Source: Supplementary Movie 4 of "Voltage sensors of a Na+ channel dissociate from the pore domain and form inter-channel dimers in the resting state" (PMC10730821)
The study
The authors put purified NavAb, a voltage-gated sodium channel from the bacterium Arcobacter butzleri, into a flat lipid (DMPC) bilayer and film single channels by high-speed atomic force microscopy (HS-AFM). NavAb is a tetramer; each subunit has a pore domain and a voltage sensor domain. They compare constructs with different voltage dependence, with no membrane voltage applied.

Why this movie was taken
It shows the N49K mutant, whose activation starts at about -50 mV (wild type about -120 mV, E32Q/N49K about 0 mV). Channels lack the C-terminal cytoplasmic domain and are held by a C-terminal His-tag on Ni2+-coated mica, so the tip scans the extracellular face from above, in buffer (20 mM Tris pH 7.4, 50 mM NaCl for this mutant). There is no fluorescent marker: the colour scale is surface height, brighter normally meaning higher. Single panel; printed clock 0.0 to 62.2 s, about 10 frames per s; scale bar 2 nm.

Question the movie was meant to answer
How are the parts of this mutant channel arranged at the extracellular surface, and does the arrangement change over time?

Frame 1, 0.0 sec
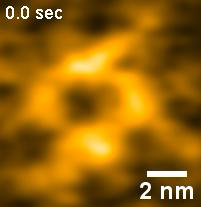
The system is a single NavAb channel, a tetramer seen from outside the membrane. The four subunits' pore domains (S5, S6 and the pore loop) surround a central Na+ pathway, and each subunit carries a peripheral voltage sensor domain (S1-S4). In general, depolarisation drives the charged S4 helices outward, and the S4-S5 linkers pass this movement to the intracellular gate. N49K starts to activate near -50 mV, so at the 0 mV used here its sensors should favour the activated "up" state, and prolonged 0 mV may also inactivate the pore. The experiment asks how the sensors sit against the pore in that condition, and whether they stay put.

In this frame the pore domain appears assembled: a raised, roughly four-sided ring, about 4-5 nm between opposite crests, encloses a depression that is probably the outer vestibule. Two opposite crests stand higher than the other two, so four-fold symmetry is imperfect, through subunit motion, tilt or tip effects. Lower ridges project from the ring, two of them about 3.7 nm from its centre, roughly where crystal structures place voltage sensors. They could be sensors near the pore, but four distinct sensors cannot be assigned. The ion gate lies on the opposite, intracellular side, so its state is not visible.

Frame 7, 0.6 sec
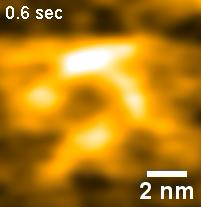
The pore domain holds together as a tetramer while its extracellular rim and surroundings fluctuate. The central depression persists throughout, and opposite crests stay about 4-5 nm apart, as expected if tight S5-S6 and pore-loop packing keeps the core stiff. Four separate crests now stand around the vestibule, most simply one per subunit. The earlier pattern of two high and two low crests was not a fixed two-fold state, because the third crest had already matched the high pair by 0.4 s and the fourth stands out only now.

The sudden extra height of one crest is weak evidence for a subunit rising, since neighbouring membrane brightens with it below a sharp edge along the scan direction, suggesting a change in tip tracking or contact.

Outside the ring, the low ridges change length and direction within tenths of a second. They could be voltage sensors shifting in fluid lipid on flexible S4-S5 linkers, but nothing yet shows a lasting detachment, or S4 moving up or down.

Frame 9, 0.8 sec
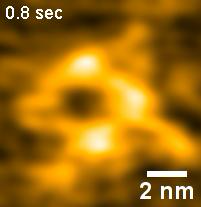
The pore tetramer stays intact, and its crests keep their places around the vestibule. The crest that jumped at 0.6 s is now level with two others, and the membrane beside it has dropped too. A brief change in tip tracking or contact therefore explains that rise better than a subunit moving outward. The vestibule also looks deeper, but with the surroundings lower as well, this says nothing about the intracellular gate.

One subunit's side of the ring has lost its distinct crest and is now a low, broad, forked rim. Its extracellular loops may be flexing, or the tip may be pressing them down; dissociation is unlikely because the rim remains continuous.

Outside the ring, a ridge runs from the opposite subunit to about 6 nm from the pore centre. A fainter ridge on the same course was already there at 0.2 s, so it is probably a real arm of the channel, such as a tethered voltage sensor. Its reach alone does not show that the sensor has left its packed position, because the tip broadens the sensor's outer edge.

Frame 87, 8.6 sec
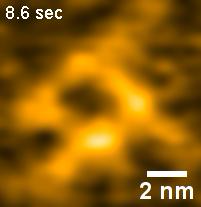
The channel keeps a recurring layout over nearly 8 s: a stable pore tetramer with mobile, probably sensor-bearing arms still attached. Ridges leave three of the four subunits again and again, each bending the same way around the pore, as expected for a protein with rotational symmetry. The ridge noted at 0.8 s is therefore no one-off, and lipid or tip smearing becomes less likely, since smearing should not favour these separate directions.

The arms lengthen, fade and partly break up, yet return to the same sides. Their tips range from about 3.5 to nearly 6 nm from the pore centre, so the sensors could be flexing in the bilayer on their S4-S5 linkers and covalent links to the pore. No arm shows lasting separation, which fits activated sensors staying near the pore at 0 mV, though S4 position is not resolved.

The fourth subunit's rim was only transiently forked; it is now broad and continuous, still without a distinct arm. Crest heights keep fluctuating without a lasting trend.

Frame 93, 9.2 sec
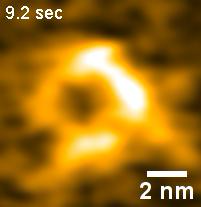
Two neighbouring subunits of the intact tetramer now stand much higher at the extracellular surface, and their crests merge into one continuous ridge. They were still separate at 9.0 s, so the change came within about 0.2 s. Unlike at 0.6 s, the adjacent membrane does not rise with them, and the opposite side of the ring changes little, so a general tip-tracking jump is less likely. The channel may have tilted, or extracellular loops may have lifted, but tip contact that affects only tall protein remains possible. A simple rigid tilt fits poorly, because the opposite rim shows no matching drop.

In the same step, one raised subunit loses its arm. The arm was still clear at 9.0 s, and its place about 4.5 nm from the pore centre is now near membrane level. The height gained between the two raised crests makes it plausible that this sensor swung against the neighbouring subunit's pore domain, but it could instead have undocked or sunk below detection. The other two arms stay attached, though one is faint. The vestibule looks smaller and shallower, probably because the tip enters less freely, so this is no evidence of gate closure. One frame cannot establish a new stable state.

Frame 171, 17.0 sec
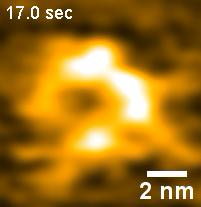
The channel has settled into a new arrangement around an intact pore tetramer. The change at 9.2 s lasts: the raised subunit that lost its arm does not regain it over nearly 8 s, its former place about 4.5 nm from the pore centre stays at membrane level, and both raised crests remain taller than before. The other two subunits and the other two arms keep their earlier average heights, so a general change of tip or force fits poorly. Height has been gained between the raised pore domains and in a low ridge just beyond the second one, about 4.5-5.5 nm out. The missing sensor may therefore have swung toward its neighbour and packed there. It could also have undocked and become too mobile to image while loops rose separately, and a taller crest may widen the ridge.

On top of this step, the bridge between the raised crests flickers, low at 10.2 and 13.2 s and tall again at 17.0 s, too quickly for these frames to follow as separate contact states.

The second raised subunit keeps its arm, which reaches about 6 nm at 17.0 s. The next subunit's arm shows a separate spot about 4 nm out at 13.2 s and is continuous by 15.6 s, as a sensor on a poorly resolved link could. It now looks forked, though the thinner branch follows the scan direction. S4 position and gate state remain unresolved.

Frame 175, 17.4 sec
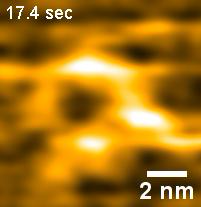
The bridge between the two raised subunits weakens within about 0.2 s while the pore tetramer stays assembled. It is still tall at 17.2 s. By 17.4 s its middle has dropped, though a lower link remains, and one subunit's high point lies about 1 nm farther along the ring and outward, at the base of its arm. This would fit a sensor moving away from the neighbouring pore domain, supporting the reversible contact proposed earlier. However, streaks along the scan direction now cross protein and membrane alike, so disturbed tip tracking could also reshape the crests, and the deeper-looking vestibule is no sign of gating.

That subunit's arm remains attached at 17.2 s and still reaches about 5.5 nm from the pore centre, although its brightened outer end is now streaked. The next subunit's thin branch has gone by 17.2 s while its broader arm persists faintly, favouring motion during scanning over a true fork. Full sensor dissociation is not evident.

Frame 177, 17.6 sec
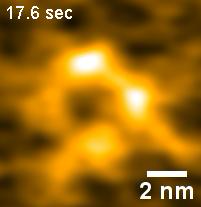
The intact channel returns to its familiar layout, with the long arm still attached, so nothing seen at 17.4 s was dissociation. The streaks across protein and membrane have gone, and the displaced high point is back on the ring, about 1 nm from its position 0.2 s earlier. This reversal weakens my earlier reading that a sensor was moving away from its neighbour: disturbed tip tracking probably made much of that shift, though a brief real excursion remains possible.

The bridge between the two raised subunits is still low, and their crests stay separate in this cleaner frame. Its weakening is therefore more credible, and fits a loosened contact between neighbours. The long arm runs unbroken to about 5.5 nm from the pore centre, as expected for a tethered sensor. The next subunit's crest is lower but keeps its shorter arm, probably reflecting loop motion or tip contact. Neither S4 position nor gate state can be read here.

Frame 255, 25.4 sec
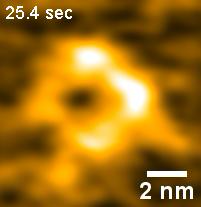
The pore tetramer remains assembled in the arrangement set up at 9.2 s: two neighbouring crests are still the tallest, and the arm lost from one of them has not returned. Around this, the periphery fluctuates with no further lasting drift over nearly 8 s. The bridge is tall at 18.8 s, weak at 20.2 s, continuous at 22.8 s and only partly joined now. At 18.8, 19.4 and 22.6 s a third crest rises with it, so part of the bridge's strength is general height gain or tip contact. At 21.6 s no such gain is seen, and the bridged region holds an extra high point about 1.6 nm from one subunit's crest. This makes a distinct element between the pore domains plausible, perhaps a voltage sensor, though a loop could also produce it.

The remaining arms behave like tethered sensors. The long arm fades and breaks near 21.6 s but is continuous by 22.8 s and now reaches about 5 nm from the pore centre. The next subunit's arm ends in a knob, separate at 22.8 s, rejoined at 24.0 s and now on a narrow, low neck about 4 nm out. The fourth subunit shows a compact knob from 21.6 to 24.0 s, now blended into its broad rim. Covalent links probably persist when too low to resolve. The rounder vestibule gives no gate readout.

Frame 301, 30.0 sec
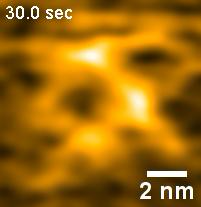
The channel still behaves as a stable pore tetramer with two mobile arms attached. The bridge between the two raised subunits is nearly continuous at 27.6 s, then weakens to a low link by 29.2 s, another reversible change. The long arm gathers into an outer knob at 27.6 s, then is continuous from 28.4 s, reaching about 6 nm from the pore centre at 29.2 s, as a tethered voltage sensor could. The next subunit's knob stands apart about 4 nm out at 27.6 s, then fades to a faint ridge, while the fourth subunit alternates between a knob, a short projection and a smooth rim.

At 30.0 s the other raised subunit gains a curved ridge extending about 5 nm from the pore centre, in the very place its arm held until 9.0 s. That sensor could have swung back out for a moment. However, streaked membrane rises at the same time and the crests lose contrast, and the only comparable signal there since 9.2 s came in the streaked frame at 17.4 s. Disturbed tip tracking or lipid is therefore the likelier cause, and no lasting return of the arm is established.

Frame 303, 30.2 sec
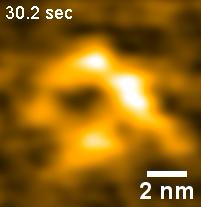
The channel returns to its clearer tethered layout, and the apparent return of the other raised subunit's arm is not sustained. The curved ridge vanishes within 0.2 s as the streaked membrane around it also drops, and the arm's former place is empty again. The 30.0 s feature was therefore probably mostly disturbed tip tracking or lipid, and the rearrangement of 9.2 s still holds.

The link between the raised subunits strengthens again: the long-armed subunit's crest now stretches along the ring toward its neighbour, with two merged high points roughly 1 nm apart. This resembles the extra element at 21.6 s, favouring a recurring structure between the pore domains. It could be the neighbour's voltage sensor packed inward, but a raised loop is also possible, and recovered tracking may exaggerate its height.

The long arm remains continuous to just over 5 nm from the pore centre. The next subunit regains its crest and a short, broad arm, while the fourth forms a low knob, so no subunit has separated. S4 position and gate state remain unresolved.

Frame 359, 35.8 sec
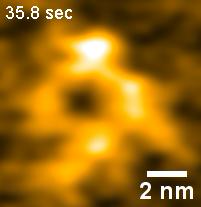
The tetramer stays assembled, but height shifts between the two raised subunits. By 35.8 s the long-armed subunit's crest is lower, still with two high points about 1.3 nm apart, which supports a recurring doubled structure. Its neighbour's highest point is now about 2.7 nm from the vestibule centre, up from 2 nm, with a lower shoulder near the old crest. The pore crest may have stayed put while a loop or that subunit's own sensor rose just outside it. Slight tilt or altered tip contact is also possible, because this outward shift appears only at the end.

The arms still cycle. The long arm is continuous near 31 s, interrupted near 34.8 s and joined again, though low, at 35.8 s. The next subunit's arm goes from an outer knob at 33.0 s to a continuous ridge reaching about 4 nm at 34.0 s, then shortens before spreading into a broad ridge. The fourth subunit forms a knob at 33.0-34.0 s that merges back into its rim. This favours sensors flexing on tethers, without lasting dissociation.

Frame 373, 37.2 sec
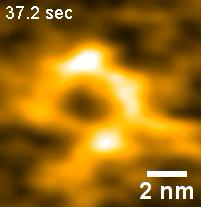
The outward shift of the highest raised subunit was brief, while the pore tetramer stays intact. Its high point is back to about 1.9 nm from the vestibule centre by 36.0 s and about 2.2 nm now, so my suggestion of a loop or sensor rising outside the crest gains no support; tilt or tip contact could equally explain it. The bridge to its long-armed neighbour goes from parted to continuous and tall by 36.4 s, then weakens again. Its middle changes most, as expected for a flexible contact between neighbours.

The long arm stays attached and now leaves its subunit at a different angle, turned roughly 20° toward the raised neighbour. A tethered voltage sensor could swing this way in fluid lipid, but the new course lies near the scan direction, so motion during scanning may contribute. The next subunit loses its crest at 36.0 s and rebuilds it by 37.0 s, with its arm again reaching about 3.5 nm, favouring loop motion or tip contact over structural loss.

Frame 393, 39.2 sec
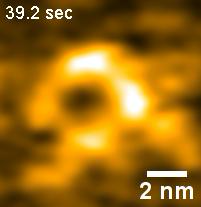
The pore tetramer holds while the contact between the two raised subunits again opens and closes, now within a few tenths of a second. Their crests are parted at 38.0 s, joined from 38.2 s, strongly bridged at 38.4 s, and linked only by a lower ridge at 39.2 s. The long-armed subunit's crest regained height by 37.6 s and has kept it, probably through loop or sensor packing.

Its long arm is back on its usual course by 37.6 s, so the 20° swing I noted was brief and may have been a scanning effect. The arm then dims, and now forms a low knob nearly 5 nm from the pore centre, like a sensor on a poorly resolved tether. A second low ridge beside it leaves a spot about 5 nm out by 39.2 s. It runs close to the scan direction, so lipid or tip motion may shape it, but it lies on the side where low height has persisted since the neighbour lost its arm at 9.2 s. A sensor displaced from that neighbour is therefore a reasonable candidate, without proof of dissociation. The next subunit loses and partly regains its crest, keeping its arm.

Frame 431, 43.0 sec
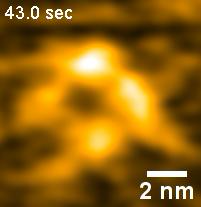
The pore tetramer persists while the contact region between the two raised subunits again loosens and reforms. The most informative moment is 41.6 s: the long-armed subunit's ridge splits into two high points about 2 nm apart. The one with the arm stays on that subunit, while the other joins the raised neighbour's crest. That second point lies where height was gained when the neighbour lost its arm at 9.2 s, which strengthens the idea of a separate element between the pore domains, perhaps the neighbour's voltage sensor. Nav channels are domain-swapped (PMC6882556), so each sensor packs against the adjacent subunit's pore domain and this would be a natural place, though a loop could look similar. By 42.4 s everything merges into one tall ridge, and now the link is low.

The long arm, a low knob at 39.2 s, is continuous again to about 6 nm, so that sensor had not detached. The low spot beside it from 39.2 s keeps flickering in the same area, so passing lipid is a less complete explanation, though its identity is open. The next subunit's arm gathers into a knob about 4.4 nm out at 41.2 s, then fades to a low ridge. The fourth subunit now spreads into a broad lobe, still without a resolved arm.

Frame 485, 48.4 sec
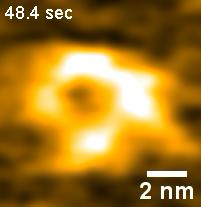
The pore tetramer stays assembled, but its extracellular face now appears raised all the way round. All four crests and the vestibule floor gain height while much of the surrounding membrane stays low. A partial version came at 44.8 s, when three crests rose but the fourth barely changed, and it had gone by 45.6 s. The whole channel could ride higher in the bilayer, but a change in tip contact or force on tall protein is at least as likely, and the shallower vestibule is no gate readout.

The bridge between the raised subunits is only a thin link at 44.0 and 47.6 s, and is tall and continuous at both moments of height gain, so part of its strength can come from a general rise. It is just as tall at 48.0 s, when the other two crests are not raised, so some strong bridges must be local, through a sensor or loop contact.

The long arm stays attached, reaching about 6 nm from the pore centre. The next subunit's arm shows a separate knob about 4 nm out at 44.8 s, is joined again by 46.6 s and is now short and broad, still consistent with a tethered sensor. Full dissociation of these two arms is not evident.

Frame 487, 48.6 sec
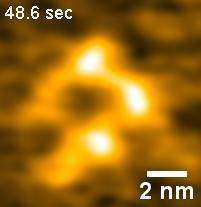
The channel's general rise reverses within 0.2 s, while its four-sided core stays in place. The three tallest crests narrow at nearly the same positions, and the vestibule again looks deeper. Membrane just beyond the raised pair, unusually low at 48.4 s, recovers as the protein drops. That opposite shift favours altered tip tracking or height levelling over the whole channel bobbing in the bilayer. The bridge thins with everything else but stays joined, so its weakening is not good evidence of a broken contact.

The next subunit changes against this trend: its short, broad arm becomes a distinct ridge reaching just over 4 nm from the pore centre. This is better evidence for a tethered voltage sensor swinging outward, though one frame cannot prove it. The long arm fades to a faint trace, most simply by sinking with the general height loss rather than detaching. The fourth subunit loses its crest and its rim looks forked again, as at 0.8 s, probably through loop flexing or tip contact.

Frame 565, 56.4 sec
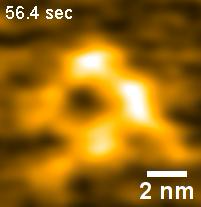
The pore tetramer holds for almost 8 s more, and its two remaining arms keep returning to the same sides, as expected for sensors tethered in fluid lipid. The third, lost from one raised subunit at 9.2 s, stays absent. The long arm, only a trace at 48.6 s, is continuous again at 50.0 s, confirming that its sensor had not detached. It fades by 52.4 s, is strong at 55.2 s and now reaches over 5 nm from the pore centre. The next subunit's outward ridge becomes a separate spot about 4.4 nm out at 50.0 s, rejoins by 52.4 s, sharpens into a bent ridge at 55.2 s, then sinks to a low, weakly joined one. These ups and downs are probably faster than the 0.2 s between the frames compared, so they do not mark slow cycles.

The bridge between the raised subunits is tall at 52.4 s even though one of their crests is lower, which again supports a local contact, by a sensor or a loop. It is now lower again. The fourth subunit regains a broad lobe, so its forked rim was transient. Neither S4 position nor gate state is resolved.

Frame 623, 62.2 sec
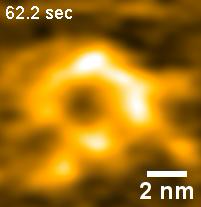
The channel ends the movie with a stable pore tetramer, but not as it began. It started with three arms and crests of more equal height; since 9.2 s one arm has been missing, and that subunit and its neighbour have stayed tallest. Within this lasting arrangement the contact between them remains variable: it is closed at 57.4 s, parted at 59.2 s and continuous again at 62.2 s.

The long arm thickens at 59.2 s, fades by 61.2 s and now ends in a knob nearly 6 nm from the pore centre on a low neck. The next subunit's arm, faint at 61.2 s, gathers into a knob about 3.7 nm out. Both fit sensors flexing on tethers that sink below resolution. The fourth subunit's rim rises into a smooth arc without a distinct arm. A low ridge beside the long-armed subunit runs close to the scan direction, but it has stood on this side since the neighbour lost its arm, so a displaced sensor is possible as well as lipid or tip broadening.

Two arms therefore stay tethered for 62 s, as expected if activated sensors remain near the pore at 0 mV. The third moved or was lost from view once, and the frames cannot say whether it repacked beside its neighbour or undocked. Sensor identity remains inferred, and S4 position and gate state are unresolved.

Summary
NavAb N49K is a tetramer whose four pore domains surround a central Na+ pathway, with one voltage sensor domain tethered per subunit. At 0 mV, well above its activation start near -50 mV, its sensors should favour the activated "up" state. Over 62.2 s the pore core stayed assembled around a persistent vestibule. Until 9.0 s, arms left three subunits, curving the same way. Between 9.0 and 9.2 s one arm disappeared for good, apart from a doubtful streaked frame at 30.0 s. In the same step that subunit's crest, its neighbour's crest and the bridge between them rose and stayed high, and a low ridge appeared beyond the neighbour, 4.5-5.5 nm from the pore centre. The other two subunits and the other two arms hardly changed on average. Otherwise the arms and bridge flickered between frames, partly through tip tracking (17.4, 30.0, 48.4-48.6 s). Sensor identity, S4 position and the intracellular gate were not resolved.

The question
The movie answers partly. It shows a stable, roughly four-sided pore ring, with opposite crests 4-5 nm apart, and an asymmetric periphery that changed once in a lasting way (9.2 s) and fluctuated before and after. The arms probably include voltage sensors: the companion wild-type movie shows four such arms with the same curvature, whereas the E32Q/N49K channel shows a nearly bare ring with mobile spots beside it.

Two arms stayed tethered throughout. Their 5-6 nm reach does not show unpacking, since a wild-type arm reaches about as far. The third sensor may have swung toward its neighbour and packed there, or undocked and become too mobile to image. So the arrangement can change at 0 mV, but one event in one channel does not prove dissociation.

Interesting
1. Sensors may move independently. One subunit lost its arm in a single step at 9.2 s while two kept theirs for 62 s, and the fourth showed only knobs or a broad lobe. Confidence is high that the loss lasted, moderate that it was a sensor moving. Extracellular sensor tags, with rotated scan directions, would test this.

2. The missing sensor may sit between the raised subunits. Height was gained there as the arm vanished, and separate high points appear there at 21.6 and 41.6 s. Nav channels are domain-swapped (PMC6882556), so a sensor normally packs against its neighbour's pore domain. A loop is the alternative, and confidence is low to moderate. Disulfide crosslinking or loop deletion could distinguish them.

3. The tall pair is adjacent, not opposite (17.0, 43.0, 62.2 s). A putative inactivated NavAb structure has a two-fold pore (PMC9754703), which this pattern does not obviously match. Its onset with the arm loss argues against fixed tip shape or uneven anchoring alone. Confidence is high for the pattern, low for a functional state. Imaging many channels with different tips and forces would show whether arm loss and crest rise go together.

